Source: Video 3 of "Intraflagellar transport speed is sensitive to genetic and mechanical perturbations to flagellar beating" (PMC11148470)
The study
The authors use fast two-colour widefield fluorescence microscopy to follow intraflagellar transport (IFT) trains, which motor proteins carry both ways along the flagellum, in live Leishmania mexicana promastigotes, a parasite with one flagellum. They ask how IFT and flagellar beating relate.

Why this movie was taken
It illustrates the imaging and analysis method on one cell free to beat in medium, filmed at 100 Hz (10 ms per frame). No deletion mutation is stated. Green, IFT52::eGFP (IFT marker); magenta, SMP1::mCh (flagellar membrane marker, used to trace the flagellum). Top left: the cell, scale bar 5 µm. Below: the digitally straightened flagellum, then its six-frame rolling average, each split by channel. Middle: fluorescence kymograph, position along the flagellum across, time downwards. Right: tangent angle kymograph (cyan to yellow, -144° to 144°; vertical bar 500 ms). A white line moves down both with the clock, printed 0 to 3090 ms; enlarged strips are attached to the kymographs.

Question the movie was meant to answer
What can be seen of the IFT marker in a beating flagellum, in single frames, in averaged straightened frames and in the kymograph?

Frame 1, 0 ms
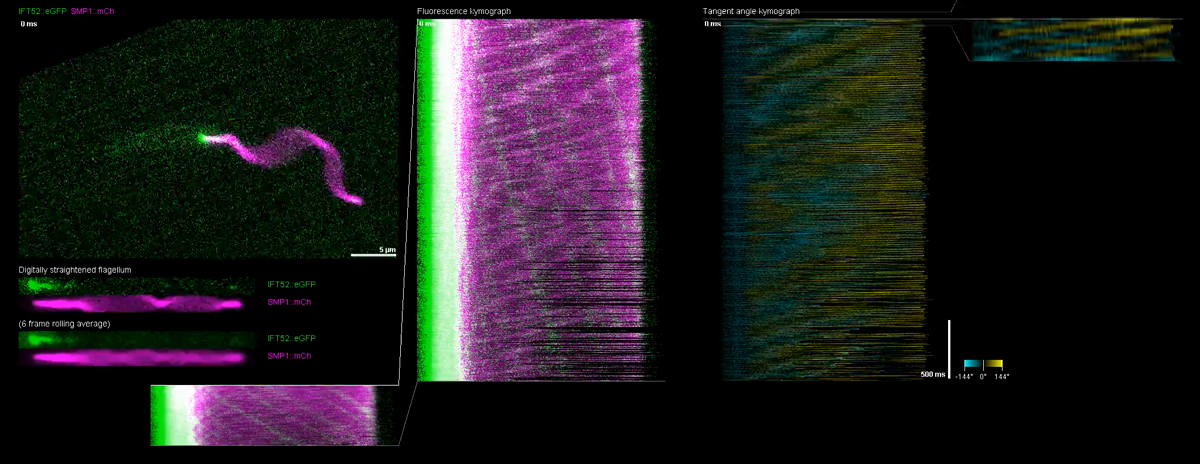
This Leishmania promastigote swims with a single flagellum. Axonemal dyneins slide its doublet microtubules past one another to bend it, and other work shows that its symmetric forward-swimming waves run from tip to base (PMC7595685). Between axoneme and membrane, kinesin-2 carries IFT trains outward and IFT dynein returns them. IFT52 belongs to the IFT-B complex, so its eGFP tag marks the trains, while SMP1::mCh outlines the membrane they travel beneath. The experiment asks whether trains can be followed while the flagellum beats freely, a first step in relating transport to motility.

The flagellum is beating now: SMP1 traces alternating bends along its roughly 24 µm, and the broad, dim stretches probably reflect fast movement within the exposure. IFT52 is concentrated at the flagellar base, consistent with the pool where trains assemble and recycle; the cell body shows only faint haze. A small IFT52 spot also sits about 1 µm short of the tip, probably material at the turnaround; the shaft between shows little above noise in one 10 ms frame. The kymograph, already displaying the whole recording, holds faint IFT52 streaks running from base toward tip at about 3.7 µm/s by the printed clock, as expected for anterograde trains; Trypanosoma brucei trains average 2.5 µm/s (PMC4003483).

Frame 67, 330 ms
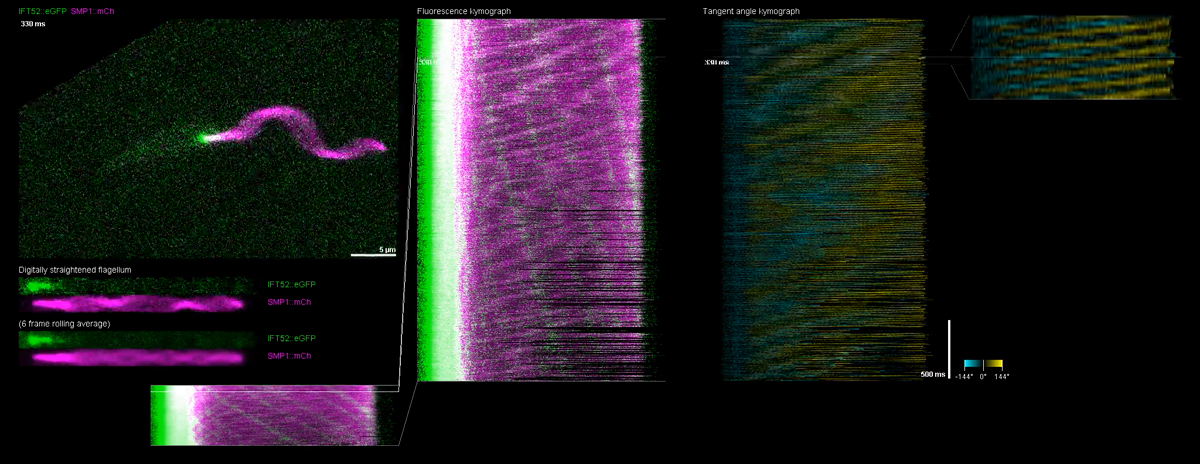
The flagellum is beating continuously, with SMP1 tracing one to two wavelengths of alternating bends and no visible pause. Successive bands in the enlarged tangent-angle strip appear earlier near the tip, as a tip-to-base wave would give. However, the shape nearly inverts at every 10 ms step, so the rate lies close to 50 Hz, half the frame rate, and a base-to-tip wave slightly slower than 50 Hz would look the same. Direction is therefore not measured here. The symmetric waveform fits the tip-to-base forward-swimming beat known from other work (PMC7595685).

IFT52 stays concentrated at the flagellar base, and the spot about 1 µm short of the tip persists in the averages. Bends sweep past trains far faster than motors carry them: at the roughly 3.7 µm/s of the kymograph streaks, a train advances just over 1 µm in this interval. On the shaft only very faint spots rise above noise; one, almost 5 µm short of the tip at about 300 ms, lies on an outward streak, so it is probably an anterograde train.

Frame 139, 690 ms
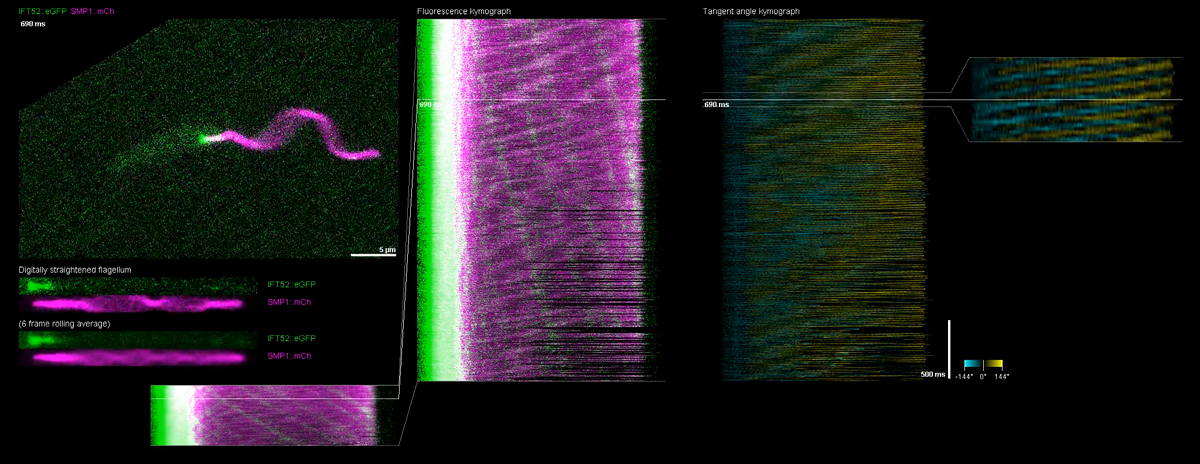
The flagellum keeps up the same beat near 50 Hz, with no pause; matching shapes creep toward the cell body by about 0.7 wavelength over 360 ms, which is still too ambiguous to give wave direction. The largest bend now lies in the distal half, and only shallow bends remain near the base, but this is a different beat phase after many cycles, not one wave followed for 360 ms. Bends look flattest close to the cell body, probably because the axoneme is anchored there.

SMP1 in single straightened frames shows narrow, bright stretches alternating with broad, dim ones that change with the beat, whereas the six-frame average is almost even. Those 60 ms span about three beats, so bend-related blur cancels, while a train at the kymograph speed moves only about 0.2 µm. Averaging therefore preserves train position: besides the basal pool and the spot near the tip, a faint IFT52 patch advances along the distal shaft, from almost 5 µm to about 3 µm short of the tip. This is probably one anterograde train, carried outward at roughly 4 µm/s while the axoneme bends beneath it.

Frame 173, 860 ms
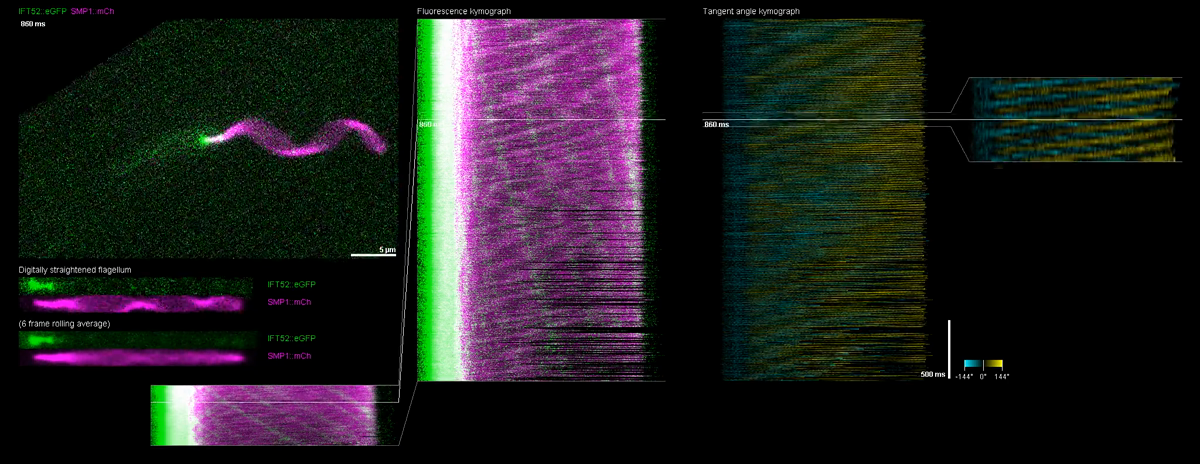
The flagellum keeps propagating alternating bends without a pause, and similar waveforms recur every 20 ms or so, so dyneins along the axoneme are probably still switching in a regular cycle. Over these 170 ms the matching shapes shift by only about 0.15 wavelength, so the rhythm lies within about 1 Hz of 50 Hz.

The most proximal micrometre or two stays nearly straight while bends sweep the rest. IFT52 is concentrated here, overlapping SMP1 and reaching slightly past its cell-body end. This probably marks the basal body and transition zone plus the segment held in the flagellar pocket, where IFT proteins gather near the anchored base. The pool persists through the beating. Averages also keep two faint IFT52 spots in the distal part: the one near the tip, and the probable anterograde train, now a little under 3 µm short of the tip. Neither is distinct in a single frame.

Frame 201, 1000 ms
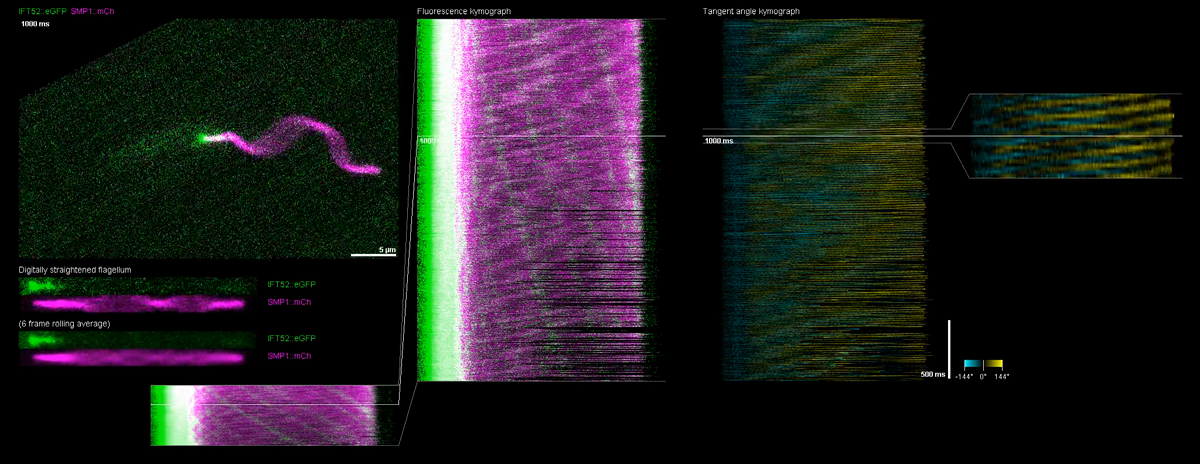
The flagellum keeps beating: it returns to nearly the same shape after 20 ms (860 to 880 to 900 ms, then 960 to 980 to 1000 ms), but is roughly inverted at 930 ms. The period is therefore close to 20 ms, about twice as fast as the 20–25 Hz reported for this beat (PMC7595685) if the printed clock is right.

Between matching shapes, the bends creep toward the cell body, about 0.4 wavelength in 140 ms. This creep is probably stroboscopic: a tip-to-base wave with a period just under 20 ms would produce it, but so would a base-to-tip wave just over 20 ms. Direction remains unsettled.

Meanwhile the distal IFT52 patch advances from about 2.9 to 1.8 µm short of the tip and begins to merge with the fainter spot already there, as the averages show. It is probably an anterograde train completing its run. In the time-compressed kymograph, such base-to-tip streaks slope opposite to the beat bands, supporting transport rather than a beating artefact.

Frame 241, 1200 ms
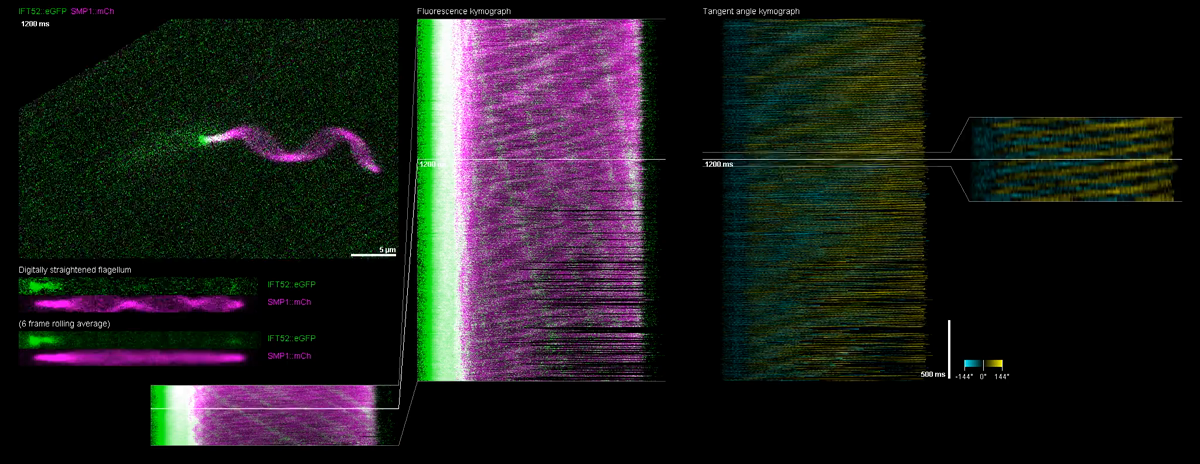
An IFT train reaches the flagellar tip region while the beat continues. The IFT52 patch that has moved along the distal shaft joins the faint spot already there, and from about 1100 ms a much brighter patch stands about 1.4 µm short of the tip, in single frames as well as the six-frame average. The kymograph shows the same history: a bright streak comes in from the shaft at about 4 µm/s and turns steep near the tip. SMP1 was already sharp there at 1000 ms without such a bright patch, so improved focus alone is an unlikely cause. The patch barely advances between 1100 and 1200 ms, so the train has probably slowed or stopped where, in other flagella, anterograde trains disassemble and are rebuilt for return (PMC11349379).

The beat continues unchanged. Shapes compared at multiples of 20 ms creep toward the cell body by roughly 0.6–0.7 wavelength over 200 ms. That fits about 53 Hz if waves run tip to base, or 47 Hz if base to tip, so direction remains open.

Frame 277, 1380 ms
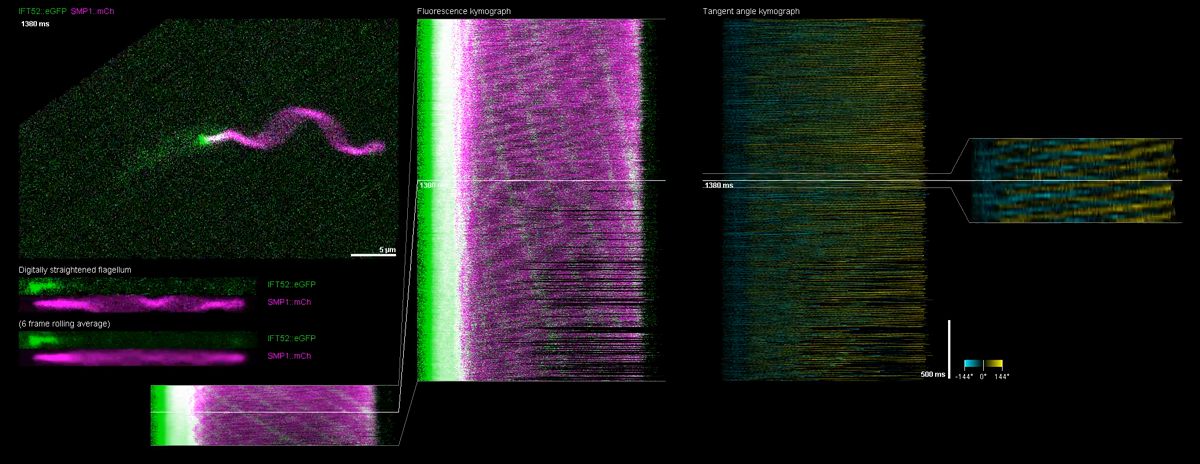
The IFT52 patch near the flagellar tip has persisted through this interval while the axoneme completed about nine beats, which supports IFT material lying beneath the membrane rather than single-frame noise. It recurs in single straightened frames and averages, and coincides with SMP1 just inside the tip around 1320–1350 ms. Its gap to the tip narrows by only 0.2–0.3 µm, roughly 1 µm/s, well below the 4 µm/s of the train that fed it. The train has therefore probably slowed or begun to spread at the end of its track, although the shift is close to tracing error. By 1380 ms the patch starts to fade; whether it is dispersing or turning around is unclear. No retrograde train visibly leaves it.

The beat continues but is not perfectly regular. Shapes 60 ms apart creep toward the cell body from 1200 to 1260 ms, nearly stall until 1320 ms, then creep again. The beat frequency therefore probably varies by a few percent around 50 Hz. Direction remains open.

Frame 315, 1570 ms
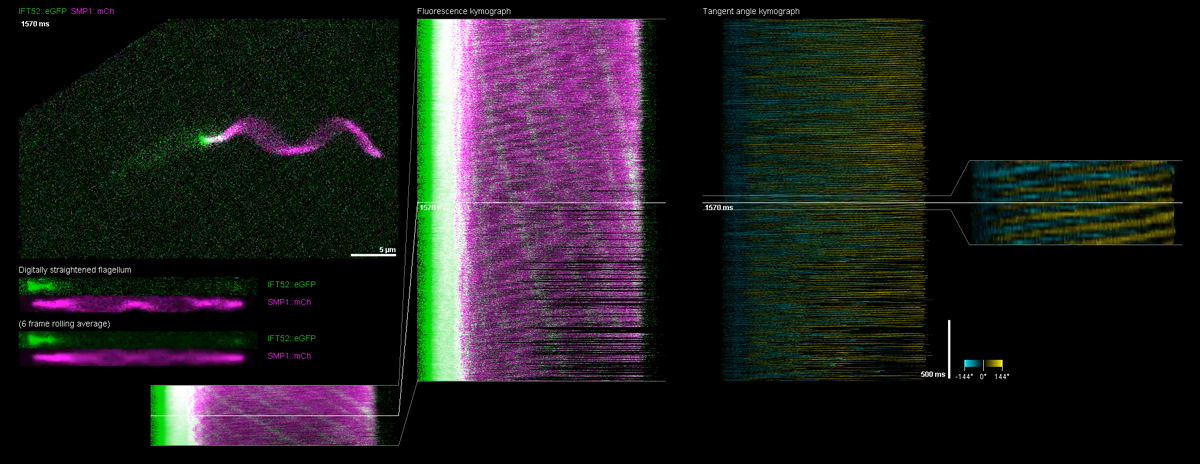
The IFT52 patch near the flagellar tip dims while the axoneme continues beating: around 1500 ms it stands only about half as far above the shaft as at its peak, yet a spot remains in the averages and is recovering by 1570 ms. If this was an anterograde train, IFT-B may be separating into smaller units before return, as known from other flagella (PMC11349379). Bleaching is unlikely, because the basal IFT52 pool holds its brightness; brief defocus remains possible. In the kymograph a second, fainter outward streak follows, now about 3 µm short of the tip, so fresh material may soon join the remnant. No retrograde train visibly leaves the tip.

The beat stays close to 50 Hz: bends are nearly inverted 30 ms apart (1380 to 1410, then 1540 to 1570 ms). Shapes of matching phase creep roughly a quarter wavelength toward the cell body from 1380 to 1500 ms, then stall. This second stall supports small variations in dynein-driven beat timing, though wave direction remains ambiguous.

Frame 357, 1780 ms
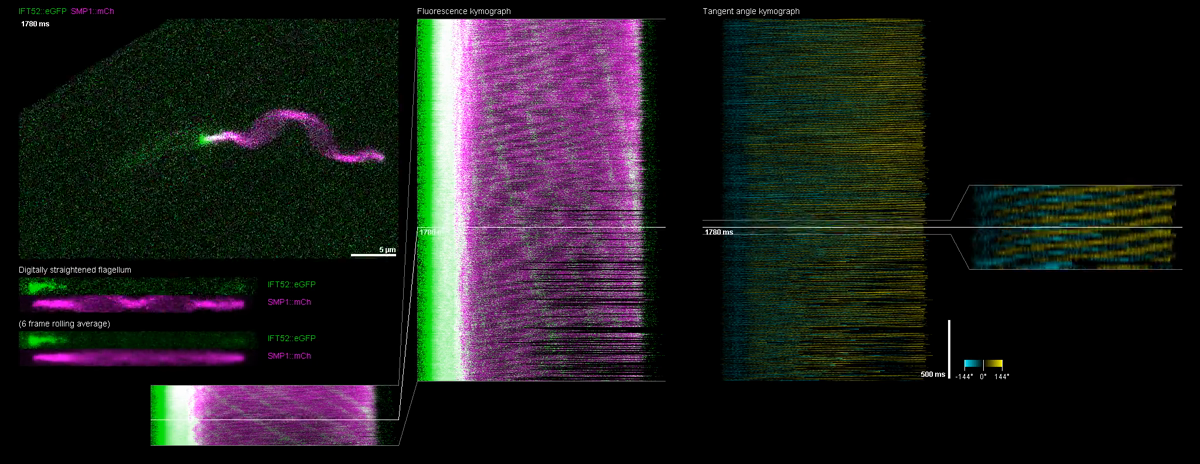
The flagellum keeps beating almost exactly in step with the sampling, and its creep briefly reverses. Between about 1590 and 1620 ms, bends of matching phase step toward the tip by about 0.15 wavelength; from 1620 to 1740 ms they nearly coincide, with 1710 ms roughly inverted, and by 1780 ms they have crept back toward the cell body. The apparent direction of creep therefore follows the match between beat and frame rate, not the true wave direction, and the dynein-driven rate must have crossed 50 Hz here.

IFT52 is renewed near the tip. The patch brightens again around 1600 ms, and at 1680 ms the averages hold two spots, about 0.8 and 2.3 µm short of the tip, the second on the fainter outward streak; by 1760 ms they lie close together. This is probably a second anterograde train catching up with material from the first. No retrograde train visibly leaves.

At 1640 ms the straightened flagellum is cut to its proximal half, although SMP1 still outlines an intact flagellum. That is a tracing failure across a blurred bend; similar failures probably cause the kymograph's dark distal gaps, rather than loss of membrane or IFT.

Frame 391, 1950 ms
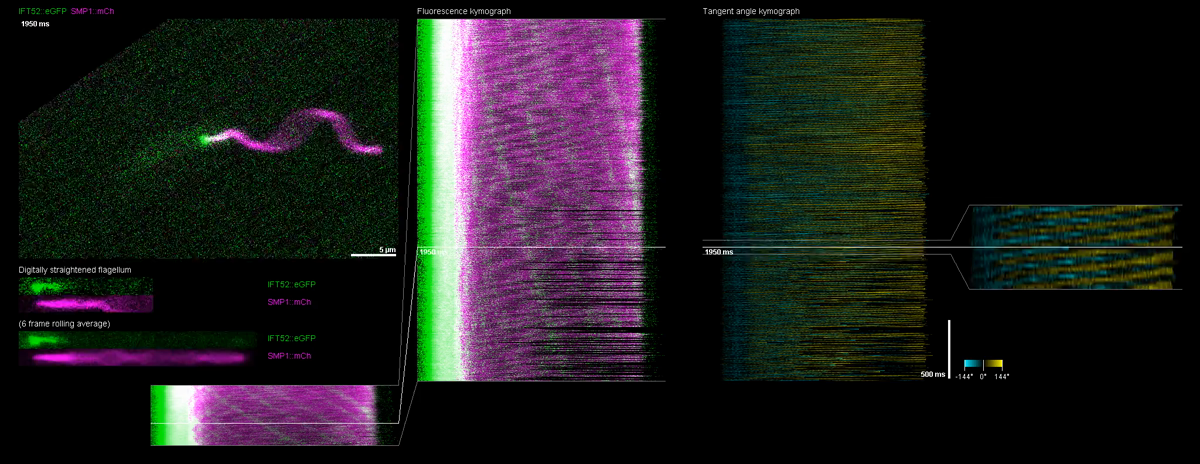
The flagellum keeps beating near 50 Hz, with no pause. At matching phases, its bends creep toward the cell body by about 0.1 wavelength from 1780 to 1840 ms, then shift little until 1900 ms. The inverted shapes at 1810 and 1950 ms give about 0.2 wavelength over 140 ms, so the average rate is only 1–2 Hz from 50 Hz. This again suggests slightly variable dynein timing, while wave direction stays ambiguous.

SMP1 is sharp at crests and troughs, where sideways motion briefly reverses, and broad and dim along the limbs between them, probably because they sweep fastest. At 1950 ms one such limb again cuts short the tracing, although the flagellum is whole; this supports the tracing-failure explanation.

The basal IFT52 pool persists and the tip patch falls back to a faint remnant. A separate outward streak in the kymograph reaches about 10 µm from the base, just short of mid-flagellum, so another probable anterograde train is under way as the earlier ones end. It is too dim to pick out in a single frame.

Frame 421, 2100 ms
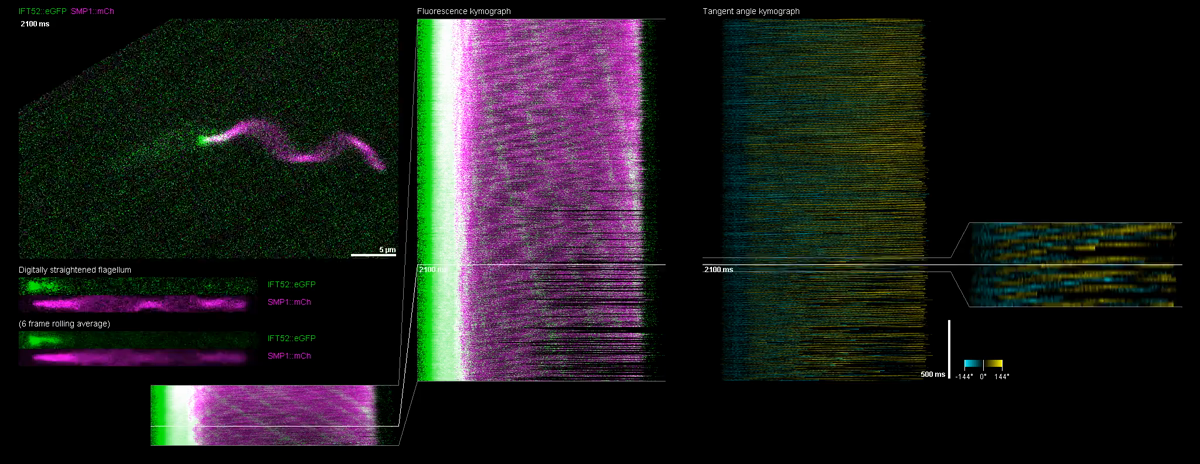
The flagellum keeps beating close to 50 Hz, and its dynein-driven timing still drifts slightly. Shapes at 1980, 2000 and 2020 ms nearly coincide, then the bends creep toward the cell body by roughly 0.1–0.2 wavelength by 2080 ms and barely move by 2100 ms. The shape at 2050 ms is inverted relative to its neighbours, as expected half a cycle away. Wave direction remains open.

The bands in the tangent-angle strip become ragged and broken here, but SMP1 shows the axoneme still forming smooth, regular bends. The breaks reflect more frequent tracing failures, such as the half-length trace at 2080 ms, rather than disordered dynein activity. SMP1 along the shaft is now about a third dimmer than at the start, probably from photobleaching, so fast, blurred limbs more easily fall below what can be traced. The averaged SMP1 dims distally at 2080 ms for the same reason: fewer complete traces contribute. The membrane itself remains continuous.

IFT52 stays pooled at the base without comparable dimming. The train approaching mid-flagellum continues outward as a kymograph streak, but averaging is now less sensitive distally, so absence of a signal there is weak evidence.

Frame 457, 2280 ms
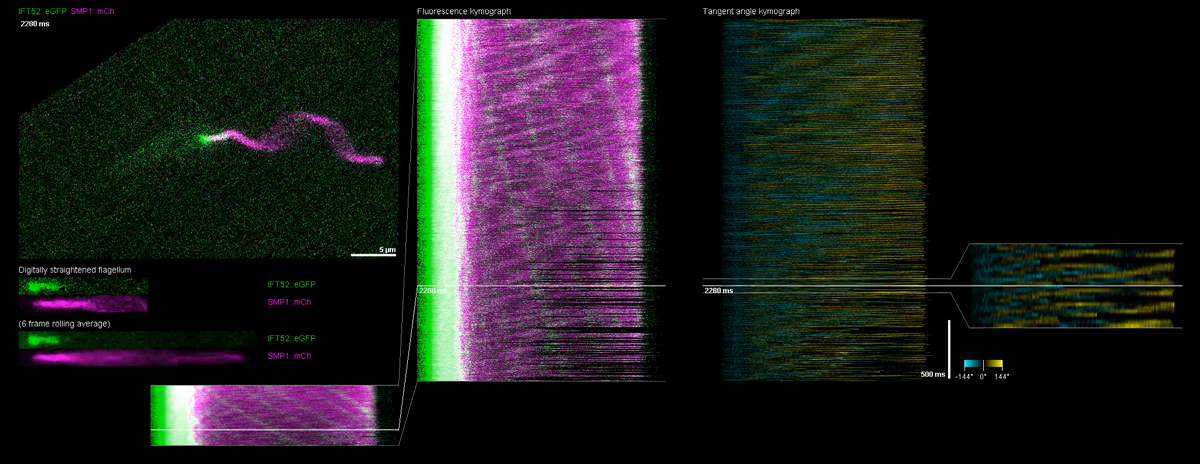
The flagellum keeps beating near 50 Hz, and its rhythm slips most clearly at the end of this interval. It roughly inverts every 30 ms up to 2250 ms. At matching phases its bends creep toward the cell body by about 0.1 wavelength from 2100 to 2160 ms, barely move until 2220 ms, then shift by roughly a quarter wavelength by 2280 ms. That final step corresponds to a rate about 4 Hz from 50 Hz, so dynein-driven timing varies by more than 1–2 Hz. The movie still cannot settle direction, but Leishmania's base-to-tip beat is known from other work to be slower and strongly asymmetric (PMC7595685), so these near-symmetric bends favour tip-to-base waves.

SMP1 outlines a whole flagellum at 2220 and 2280 ms, although both traces stop on fast-moving, blurred limbs. The distal averages are therefore depleted again, and absence of IFT52 there says little. In the better-sampled proximal half, the kymograph still carries the outward IFT52 streak, now about 12 µm from the base, so transport continues during the irregular beat. The basal IFT52 pool is unchanged.

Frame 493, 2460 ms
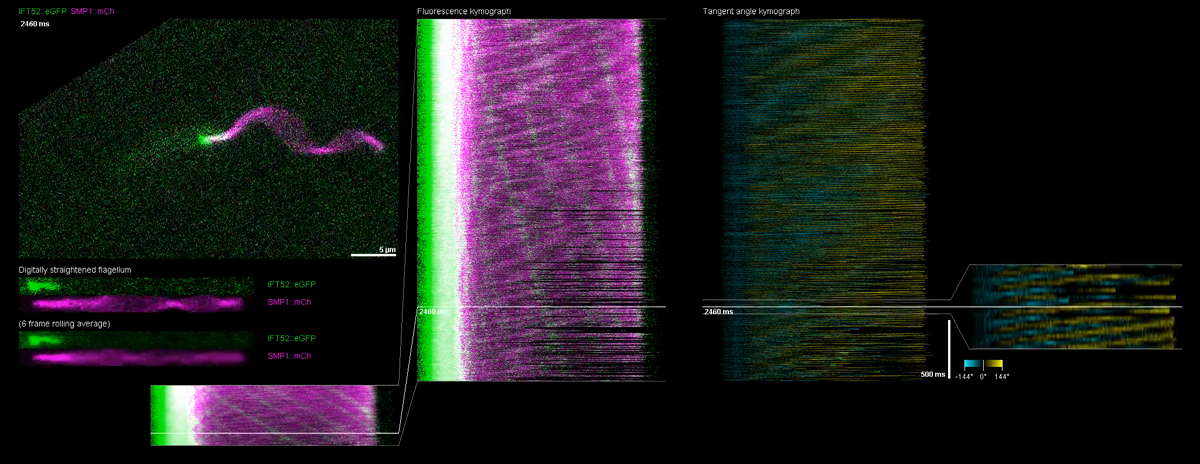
The flagellum keeps beating near 50 Hz, but it drifts more steadily than in most earlier intervals. It still roughly inverts every 30 ms. Between matching phases (2280, 2340, 2400 and 2460 ms), its bends creep toward the cell body by about 0.4–0.5 wavelength, an average rate about 2–3 Hz from 50 Hz. The creep is fastest around 2340–2400 ms and seems to slow afterward. The dynein-driven rhythm is therefore probably varying by a few percent rather than slipping suddenly; the larger step just before 2280 ms was not sustained.

SMP1 still outlines a whole flagellum at 2370 and 2430 ms, when tracing stops short and the average dims distally. By 2460 ms both the single trace and the average again reach the tip, yet no bright IFT52 accumulation like the earlier tip patch is present. That makes its absence more credible. The basal pool persists, and the outward streak at mid-flagellum continues, so the empty tip does not mean that transport has stopped.

